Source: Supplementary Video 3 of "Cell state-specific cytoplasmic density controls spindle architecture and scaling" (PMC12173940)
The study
The authors drive mouse embryonic stem cells towards neural fates in adherent culture, measure cell and spindle morphology before and during differentiation, and test what could set spindle size, including microtubule growth.

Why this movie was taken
It is an example of the recordings used to track growing microtubules. It shows one live, undifferentiated mouse embryonic stem cell (R1/E line, also carrying tubulin::GFP, which is not shown here) in mitosis, transiently transfected with EB1::tdTomato. EB1 binds the plus ends of growing microtubules, so growing ends should appear as small bright spots (comets); grey level is EB1::tdTomato signal. No drug or osmotic treatment is mentioned. Single panel, single confocal z plane (spinning disk, 100x objective), placed at the most central position in the spindle. 0.4 s per frame, 112 frames (about 45 s); no clock printed. Scale bar 5 µm.

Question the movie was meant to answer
Where in the mitotic cell are microtubule plus ends growing, in which directions do they move, and how fast?

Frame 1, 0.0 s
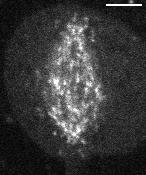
This mouse embryonic stem cell has built a bipolar spindle, the microtubule machine that aligns and then separates its chromosomes. Microtubule minus ends are gathered mainly toward the two poles, while the dynamic plus ends face the chromosomes, the opposite half-spindle or the cortex. From other work, EB1 recognises the GTP-like tubulin cap of a growing end and is lost within seconds once growth stops, so EB1::tdTomato marks only ends that are polymerising, over a weaker signal from the soluble pool and the lattice. The recording asks where these ends are and how fast they advance, because growth speed is one candidate control of spindle size.

The spindle is already assembled: EB1 fills a spindle shape tapering to two poles roughly 15 µm apart and about 7–8 µm wide at the middle. Its spots and short streaks occur near the poles, along the edges and deep inside, which suggests growing ends throughout the spindle, as expected if many microtubules start within it and not only at centrosomes. A few spots beyond the poles and flanks are probably astral ends. The shape fits metaphase, but the chromosomes are unlabelled, so the stage is inferred. Direction and speed cannot be read from one frame.

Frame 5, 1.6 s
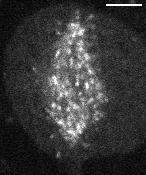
The spindle keeps its size and shape while its microtubules grow from each half toward the middle, so rapid end growth coexists with a near-steady overall structure. The clearest single ends are outside the spindle body. EB1 spots beyond both poles and beside one flank move outward by about 0.5–0.8 µm in 1.6 s, or roughly 0.3–0.5 µm/s. This supports the earlier reading that they are astral plus ends polymerising toward the cortex, although a few short tracks give only a rough speed.

Inside, spots are too dense for most to be followed by eye, but the EB1 pattern of each half-spindle shifts as a whole away from its own pole, by about 0.3–0.4 µm in 1.2 s. That is the expected polarity: minus ends toward the pole, plus ends growing toward the chromosomes and beyond. In the middle no single direction dominates, as expected if ends arriving from both halves mix there. A bright patch at one edge of the midzone barely moves over this short time; it may be several ends growing in succession within a bundle rather than one comet.

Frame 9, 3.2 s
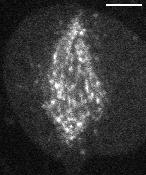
The spindle keeps its size and two poles while individual EB1-bearing ends turn over beneath that steady outline. Beyond one pole, an astral end keeps growing outward, covering about 0.6 µm in 1.6 s (roughly 0.4 µm/s), which supports the earlier range. Near the other pole, one astral spot dims as it nears the cell edge, while another persists farther outward. The dimming fits growth stopping near the cortex, but an end tilting out of the single plane would look the same.

Inside, most ends that can be followed grow away from their own pole at about 0.3 µm/s, roughly three-quarters of them in one half-spindle and three-fifths in the other. The middle holds ends of both directions in similar numbers, and along one edge two ends moving oppositely pass about 0.6 µm apart at 2.8 s. Microtubules of the two half-spindles therefore interdigitate there, although one plane cannot show whether they share a bundle. The streak noted near the middle is lost by about 2 s, through paused growth or exit from focus, and its bright neighbour creeps forward and lengthens into a roughly 2 µm line along the axis, more like a bundle with several growing ends than one free comet.

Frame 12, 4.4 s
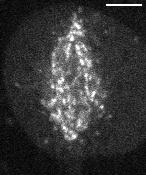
One EB1-bearing microtubule end inside the spindle can be followed clearly, growing from the more sharply tapered pole toward the middle. It advances in small, even steps, about 0.4–0.5 µm in 1.2 s (roughly 0.4 µm/s), as expected for a plus end growing away from its own pole. That is close to the astral speed, suggesting similar polymerisation in both places. The other half-spindle supplies the opposite growth: most of its resolved ends move toward the tapered pole, and near the middle one of them, at about 0.3 µm/s, passes an oncoming end less than 1 µm to its side. Opposite polarities therefore intermingle, though not demonstrably in one bundle.

Astral ends continue outward at about 0.3–0.4 µm/s beyond the tapered pole and beside one flank. Beyond the other pole, the outermost spot advances little and fades at the cell edge, fitting arrest near the cortex or exit from focus. In the midzone, the axial streak and a bright neighbour shift little while more EB1 spots line up along them, strengthening the bundle interpretation. A faint oblique line also appears there, perhaps weakly labelled lattice entering the plane.

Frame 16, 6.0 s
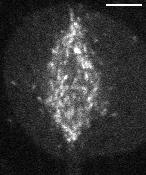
The two interior streams of growing ends continue, and in the middle of the spindle growth toward the tapered pole now predominates. From about 5.2 s, a bright EB1 streak in the midzone advances obliquely toward that pole by roughly 0.6 µm in 0.8 s. This suits a plus end from the other half-spindle, opposite to the earlier track, and about seven in ten ends resolved in the middle move the same way. The streak sat nearly still beforehand, so successive ends along a bundle could mimic part of its jump and its own speed is uncertain; the typical interior end advances at about 0.3 µm/s.

Astral ends on both flanks advance steadily about 0.6 µm in 1.6 s (near 0.4 µm/s), and another end extends outward from the spindle edge at a similar pace. Spots near the cell edge hardly move, and one fades, again fitting arrest or loss from the plane.

The long midzone line breaks up, leaving a nearly stationary spot, so that EB1 alignment was short-lived. The faint oblique line vanished within 0.4 s, giving little support to the lattice interpretation.

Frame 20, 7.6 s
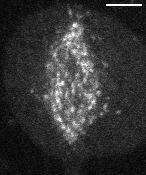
The microtubules of this spindle keep renewing their growing ends while its length and poles stay steady. Astral growth is again clear: EB1-bearing ends beside both flanks advance about 0.65 µm in 1.6 s (roughly 0.4 µm/s), and from 6.4 s another end becomes visible beside the tapered half-spindle and moves outward slightly more slowly. EB1 spots near the cell edge disappear or fade, again fitting growth arrest or exit from the plane.

Inside, one midzone end seems to grow away from the tapered pole at about 0.3–0.4 µm/s, although it dims partway and could be two ends in succession. Opposite growth does not rest on the earlier streak, which stalls and is barely visible by 7.2 s: near one edge and closer to the axis, separate ends advance steadily toward the tapered pole at about 0.3 µm/s, and most ends resolved in the middle do the same. The bright patch at the spindle edge seems stationary as a whole while separate EB1 peaks move through it, which supports a bundle with repeatedly growing ends.

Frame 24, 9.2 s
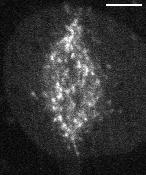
The spindle is sending a newly visible astral end out from one pole, where no EB1 spot stood at 7.6 s. From 8.0 s its EB1 tip moves about 0.7 µm toward the nearby cell edge in 1.2 s (roughly 0.5–0.6 µm/s, a little above most earlier estimates). By 9.2 s a thin line of about 2 µm trails it, probably the EB1 comet plus weak lattice signal. Whether it was newly nucleated or grew into focus cannot be told.

At the other pole, a bright EB1 spot brightens, barely moving until 8.4 s, then spreads outward as it dims. That fits ends leaving a centrosome, although small pole motion could contribute. Flank behaviour is mixed: one end advances at about 0.35 µm/s while others stall or fade.

Inside, the two opposing streams are especially orderly: at least three-quarters of the ends resolved in each half-spindle grow away from their own pole, at about 0.3 µm/s, and the middle contains both directions. Against that flow, an oblique pair of spots holds position near the middle, and an arc of signal is clear only at 8.8 s, more likely a chance alignment of ends than a bent microtubule.

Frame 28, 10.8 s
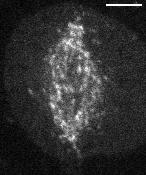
The astral microtubule sent out from one pole has reached the cell edge, and a second growing end now seems to follow the same path. The first EB1 tip slows to about 0.3 µm/s or less and dims from 10.0 s, while a brighter streak appears behind it near the pole and extends outward. That suggests a polar bundle used repeatedly, though regrowth of one microtubule is possible.

The steadiest flank end still grows at about 0.35 µm/s. On the opposite flank, several spots barely move and vanish, so growth stopped or the ends left the plane.

Inside, a compact EB1 spot in the other half-spindle shifts about 0.6 µm toward the middle in 1.6 s (near 0.35 µm/s), consistent with an end growing away from its own pole. Its bright neighbour stays put, more like a bundle with successive ends. In the facing half-spindle, ends near both edges grow the opposite way at about 0.2–0.3 µm/s. A streak that brightens there at 10.8 s, angled toward the middle, is too new to be given a direction.

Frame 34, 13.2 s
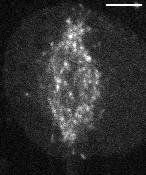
Both poles are now sending growing astral ends outward while the spindle's overall dimensions hold. Where the earlier comet had faded near the cell edge, its follower keeps growing: from 11.6 s its EB1 tip advances about 0.7 µm in 1.6 s (near 0.4–0.5 µm/s). The line linking it to the pole fades, as expected if EB1 leaves the ageing lattice behind the tip, and another spot appears on the same path, supporting repeated use of that route. At the opposite pole, a spot that hardly moved until 12.0 s then grows outward at about 0.4 µm/s. The flank end fades and reappears about 0.65 µm farther out after 2.4 s, so it may have left the plane or paused.

Along one spindle edge, an end brightens and advances away from its nearer pole at 0.3–0.4 µm/s. The streak that brightened at 10.8 s disperses, but other ends there keep growing toward the middle at about 0.3 µm/s. A central spot creeps the opposite way, toward their pole, at about 0.2 µm/s, as expected for an end from the far half-spindle that has grown past the middle. Near the other edge, two ends moving oppositely at 0.3 µm/s pass about 0.7 µm apart.

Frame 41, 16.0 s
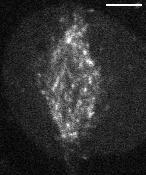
The fate of astral ends near the cortex is clearer now. Beyond the pole that sent it out, the EB1-bearing follower that was advancing at 0.4–0.5 µm/s barely moves for 2.8 s, yet keeps its EB1. A fully stopped end should lose EB1 within seconds, so it may be growing slowly against the cortex or turning along it or out of the plane. Another faint end reaches the edge nearby.

At the opposite pole, the spot noted earlier grows outward about 0.9 µm (near 0.33 µm/s). A second end leaves sideways, extending roughly 0.6–0.7 µm in 1.2 s before it is lost by 15.2 s.

Along one spindle edge, the bright end keeps growing toward the middle at about 0.25 µm/s while another EB1 spot follows behind it at about 0.5 µm/s, supporting successive growth along a bundle.

Inside, some midzone spots barely move and disperse by about 14.4 s, but the streams around them persist. Close to the axis, the central spot moves on toward the follower's pole at about 0.25 µm/s while other ends grow away from that pole at about 0.3 µm/s. At 16.0 s EB1 traces a line of about 3 µm, perhaps a bundle in the plane, but it shows no growth direction. Spindle length holds.

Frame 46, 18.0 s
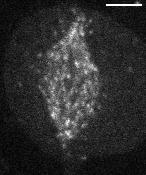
The spindle's two margins now show microtubules growing in opposite directions, each away from its own pole. On one flank, an EB1-bearing tip advances about 0.9–1.0 µm in 2.0 s (near 0.5 µm/s), trailed by a thin line running back toward its half-spindle. On the opposite edge, the front of the bright bundle moves toward the middle at roughly 0.35–0.4 µm/s, fitting continued successive growth there. On that same edge, ends from the other pole grow toward it at 0.2–0.3 µm/s and are now only 1–1.5 µm from the leading ends, so growth from the two half-spindles converges along one margin.

The 3 µm interior line breaks up by 16.4 s, leaving a spot that barely moves before fading, so it was probably a brief alignment of ends. Elsewhere inside, ends of each half mostly keep growing away from their own pole.

At one pole, EB1 gathers into a streak at 16.8 s and the signal then shifts outward, from growing polar ends or slight pole movement or tilt. Beyond the opposite pole, a spot near the cell edge holds position and keeps EB1 throughout, again hinting at slow growth or turning there.

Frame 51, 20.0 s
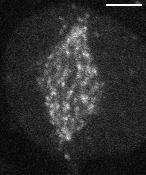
Astral growth continues from both poles, and two ends near the cortex now part company. Beside one pole, an EB1-bearing end grows sideways into the cytoplasm, covering about 0.9–1.0 µm in 2.0 s (near 0.5 µm/s). Beyond the opposite pole, the spot that had held position dims and is lost by 19.6 s, so its apparent slow growth did not last; it probably stopped, or left the plane. A neighbouring end brightens near the cell edge, advances slightly, then stays put for about 1 s while keeping its EB1.

Inside, one spot persists throughout and drifts from its own half-spindle toward the middle at only about 0.25 µm/s, slower than the astral end. In the other half, a 1 µm oblique line appears at 18.4 s and stays in place, but its brightest point shifts about 0.6 µm along it the opposite way, which fits an end growing along a bundle or changing intensity within it. Nearer the middle, two ends moving oppositely pass about 1 µm apart at 18.4 s, so the two polarities stay intermingled. On the edge with the bright bundle, ends from both poles continue to approach each other.

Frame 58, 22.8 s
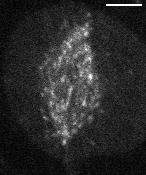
Inside the spindle, ends growing in opposite directions now pass close to one another. A midzone EB1 spot advances about 0.6 µm along the axis between 20.0 and 21.6 s (near 0.4 µm/s), then stalls. To one side, a pair of spots drifts away from the pole the first is approaching, at roughly 0.3 µm/s, merging on the way. By 22.8 s, about 2.5 µm beyond the middle, an end from the far half-spindle growing at about 0.4 µm/s passes within about 0.6 µm of a slower oncoming end. This shows that polarities interleave well away from the equator, though not whether the two share one bundle.

Nearby, a short streak becomes a line of about 3 µm by 22.8 s. Its midzone end barely moves while its poleward end extends faster than 1 µm/s, well above the measured growth rates, so a bundle tilting into the plane or several ends aligning is more likely than one growing end.

Beyond one pole, the end resting near the cell edge fades by about 21.6–22 s, fitting delayed growth arrest or exit from focus. Meanwhile another astral end beside that pole grows outward at about 0.35 µm/s, and a fresh spot appears just outside the pole at 22.4 s, so astral growth is still being renewed.

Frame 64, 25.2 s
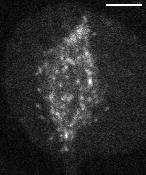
Astral microtubules are growing from both halves of the spindle at similar rates. Beyond each pole, an EB1-bearing end extends about 0.8–0.9 µm in 2.4 s (0.35 µm/s), with most of the advance before about 24.4 s. Two ends on one flank move outward at 0.3–0.35 µm/s. On the opposite flank, one spot creeps at below 0.2 µm/s, so growth is not uniform.

The 3 µm interior line fragments by 23.6 s, and only a faint remnant is left at 24.0 s. That rapid loss supports a bundle passing through the plane or ends briefly aligning, not one fast-growing end. The EB1 spot left in that area stays put and broadens.

Elsewhere inside, a midzone spot shifts about 0.8 µm along the axis (near 0.35 µm/s), though it is unclear at 23.6 s and could be two ends. A second, seen from 24.0 s, moves the same way at a similar pace. Most ends resolved in the middle share that direction, but others grow the opposite way there at about 0.3 µm/s. In the edge bundle, the brightest point shifts about 0.7 µm toward the middle while its front hardly advances, again fitting ends following one another. The spindle holds its length.

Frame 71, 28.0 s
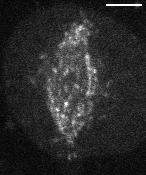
Growing ends beyond one pole give one of the steadiest astral tracks so far. Two or three EB1 spots that begin as one clump spread apart and advance about 1.2 µm in 2.8 s (0.4–0.45 µm/s) toward the cell edge, probably several microtubules growing side by side. Two flank ends move outward at 0.35–0.5 µm/s. A thin sideways line about 2.5 µm long joins the same pole to a spot that barely moves, but fades by 28.0 s, so an astral microtubule briefly lying in the plane is likelier than fast growth.

The edge bundle fills in to a continuous line of about 5.5 µm by 27.6–28.0 s. Its leading bright spot is nearly still and its midzone-facing end appears at 26.4 s and then holds, but behind them, nearer the pole, EB1 peaks keep moving along the line toward the middle at about 0.3 µm/s. Several microtubules growing one behind another, with their lattice partly in focus, fit this better than a single end.

Inside, one bright spot shifts only about 0.3 µm toward the nearer pole from 27.2 s, too briefly to assign polarity. Opposite growth is clearer beside the other edge, where an end from each half-spindle meet and pass at about 28.0 s on the same line, within about 0.5 µm sideways. That is as expected of an antiparallel pair, though their depths are unknown.

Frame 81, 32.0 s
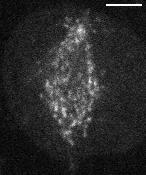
The spindle renews its astral array unevenly: ends beside the flanks mostly fade or leave the plane, while from about 30.8 s several EB1 spots fan out around one pole, where few stood at 28.0 s. They are too brief to time. Beyond the opposite pole, the steady group merges into one faint spot that advances about 1 µm in 4 s (near 0.3 µm/s), slower than before, on a weak line back to the pole.

The edge bundle briefly reaches almost to its pole around 30 s, then breaks into spots by 32.0 s, better explained by changing EB1 occupancy or focus than by one microtubule. Alongside it, a spot moves away from that pole at about 0.4 µm/s until 30.0 s. On the other edge, a front holds position after 30.0 s.

Inside, the bright spot from 28.0 s dims and lengthens while another brightens nearer the pole, so whether its first shift was opposite growth stays open. Other ends carry the answer: the two that met near the edge at 28.0 s separate again, each continuing in its own direction. Overall about two-thirds of the ends resolved in each half-spindle still grow toward the middle. Spindle length holds.

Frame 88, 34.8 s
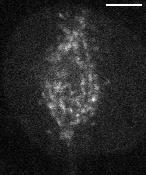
The spindle keeps sending plus ends away from both poles. Along one edge, an EB1-bearing spot in the half-spindle of the pole with the astral fan moves about 1.2–1.4 µm toward the middle in 2.8 s (0.4–0.5 µm/s), though neighbouring spots could mimic part of this. In the other half-spindle, a bright interior streak stays put until 32.8 s, then shifts about 0.8 µm the opposite way in 2 s (near 0.4 µm/s). In that same half, 2–3 µm from the middle, ends growing in opposite directions at about 0.3 µm/s pass within 0.2–0.5 µm of each other between 32.4 and 34.8 s. This is the closest approach so far and would suit antiparallel neighbours in one bundle, but crowding there is high and depth is unknown.

One astral end in the fan can now be timed, growing outward at about 0.35 µm/s, like another beside a flank. As EB1 at that pole disperses, short lines radiate from it at 34.4 s. Beyond the opposite pole, the faint spot disappears.

Two near-parallel lines appear inside around 34.4 s and break up by 34.8 s, too fast for single-end growth, so focus or changing EB1 occupancy is likelier. The central EB1-poor gap may be space occupied by chromosomes, but they are unlabelled.

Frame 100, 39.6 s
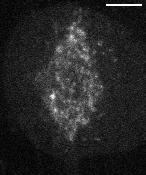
The spindle again shows ends of opposite polarity sharing one half-spindle. On the side away from the earlier astral fan, an edge EB1 spot shifts about 0.6–0.7 µm toward the nearer pole by 36.4–37.2 s, then creeps on more slowly. A central spot about 3 µm away moves from that pole toward the middle at about 0.3 µm/s, a steady track from 34.8 to 38.8 s. The edge spot lies 2–3 µm past the middle, so it is probably a plus end from the fan-side half-spindle that has grown across the equator, as bridging microtubules do in human spindles [PMC7924949].

Sideways astral growth is clearer. One end beside the fan-side half-spindle advances about 2 µm in 4.8 s (0.4–0.45 µm/s), while a neighbour stays put for 1.6 s yet keeps its EB1. Two ends in the opposite half move outward at roughly 0.3 and 0.4 µm/s.

An oblique line about 2 µm long beside the EB1-poor centre holds position from 36.4 s and breaks up after 38.0 s, suggesting a bundle with several ends. A bright spot on the other edge barely moves as it intensifies, so ends may be gathering there. The spindle keeps its length.

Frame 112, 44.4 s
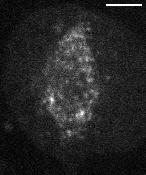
The spindle ends the recording still polymerising in both halves, each mostly outward from its own pole. In the half-spindle away from the earlier astral fan, an edge EB1 spot advances about 0.8 µm toward the middle by 41.2 s (near 0.5 µm/s) and merges with the bright spot that had barely moved. This supports ends gathering there; the cluster then stretches into a 2 µm streak and compacts again almost in place. On the opposite edge, a spot static until 42.8 s moves inward at roughly 0.35 µm/s, while another seems to approach from the far pole. In the fan-side half, two ends growing oppositely at about 0.3 µm/s pass within about 0.3 µm at 42.0 s, so interleaving persists to the end, though shared bundles remain unproven.

A flank astral end grows about 1 µm from 40.4 to 43.6 s (0.3–0.35 µm/s), then is lost. EB1 beyond the poles thins, and the outline shortens by about 1–1.5 µm; the pole away from the fan is by now much the dimmer of the two, so fewer polar ends or slight tilt of that pole out of the plane is likelier than true shortening. No anaphase-like elongation appears over the 45 s.

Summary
This embryonic stem cell keeps a bipolar, probably metaphase spindle nearly steady while its microtubules keep growing beneath that outline. At 0 s the spindle is about 15 µm from pole to pole, and EB1::tdTomato marks growing plus ends at its poles, edges and interior. Throughout the recording two streams of ends run from the poles toward the middle and pass through each other there, while astral ends grow outward. One astral end leaves a pole at 8.0 s, reaches the cell edge by about 10.8 s, and is followed along the same path. From 13.2 to 16.0 s that follower barely moves yet keeps its EB1. Astral growth is uneven: from 25.2 to 28.0 s a group of ends advances together beyond one pole, and from 30.8 s ends fan out around the other.

Along the edges, successive ends follow one another toward the middle, and one bundle briefly fills into a 5.5 µm line near 28 s. EB1 fluorescence bleaches steadily. By 44.4 s the outline is about 1–1.5 µm shorter and one pole has dimmed well beyond bleaching, more likely from fewer polar ends or tilt than real shortening. The spindle shows no anaphase-like elongation.

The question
The movie answers most of it. Plus ends grow throughout the spindle and in the astral array, from 0 s onward. Astral ends move outward toward the cortex, best seen at 13.2, 25.2–28.0 and 34.8–39.6 s. Inside each half-spindle about two-thirds of the ends that can be followed grow away from their own pole. At the equator the two directions are nearly balanced, and 2–3 µm beyond it a fifth to a third still grow toward the nearer pole. Ends moving oppositely pass within about 0.2–0.7 µm of each other (2.8, 28.0, 32.4–34.8, 42.0 s), which fits antiparallel neighbours but cannot prove one shared bundle. Typical speeds are about 0.3 µm/s (18 µm/min) both inside and in the astral array, most between 0.2 and 0.4 µm/s; the faster values of 0.4–0.5 µm/s come from short, steady runs. Motion out of the plane is missed, so true speeds may be slightly higher. They match the 15–20 µm/min of EB3 comets in bridging fibres of human metaphase spindles [PMC7924949]. One cell cannot show whether growth sets spindle size.

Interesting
1. Many ends grow past the equator and into the opposite half-spindle (12.8, 22.8, 28.0, 36.4 s). In human cells, bridging-fibre ends cover about 2 µm beyond the equator [PMC7924949], so bridging microtubules are a likely source here. I am confident of the crossing and moderately sure of the structure. Test: add kinetochore and PRC1 markers and image faster in 3D.

2. Edge bundles look fixed but carry EB1 ends one behind another toward the middle (13.2–25.2, 28.0 s). They could arise at the pole or by branching from existing microtubules. I am fairly sure of the successive growth and unsure of its source. Test: deplete augmin and map where tracks begin.

3. Some astral ends hardly move near the cell edge yet keep EB1 for 1–6 s (13.2–19.2, 20.0–21.6 s). They could be growing slowly against the cortex, or turning along it or out of the plane. Confidence is low to moderate. Test: add a membrane marker, use lattice light-sheet imaging, and perturb cortical dynein or CLASP.

4. One pole gradually loses about a third of its share of EB1, mostly after 20 s, while the other keeps its share. That pole may tilt out of the plane, or support fewer growing ends. Confidence is low. Test: image the tubulin::GFP and a centrosome marker together with EB1 in 3D.

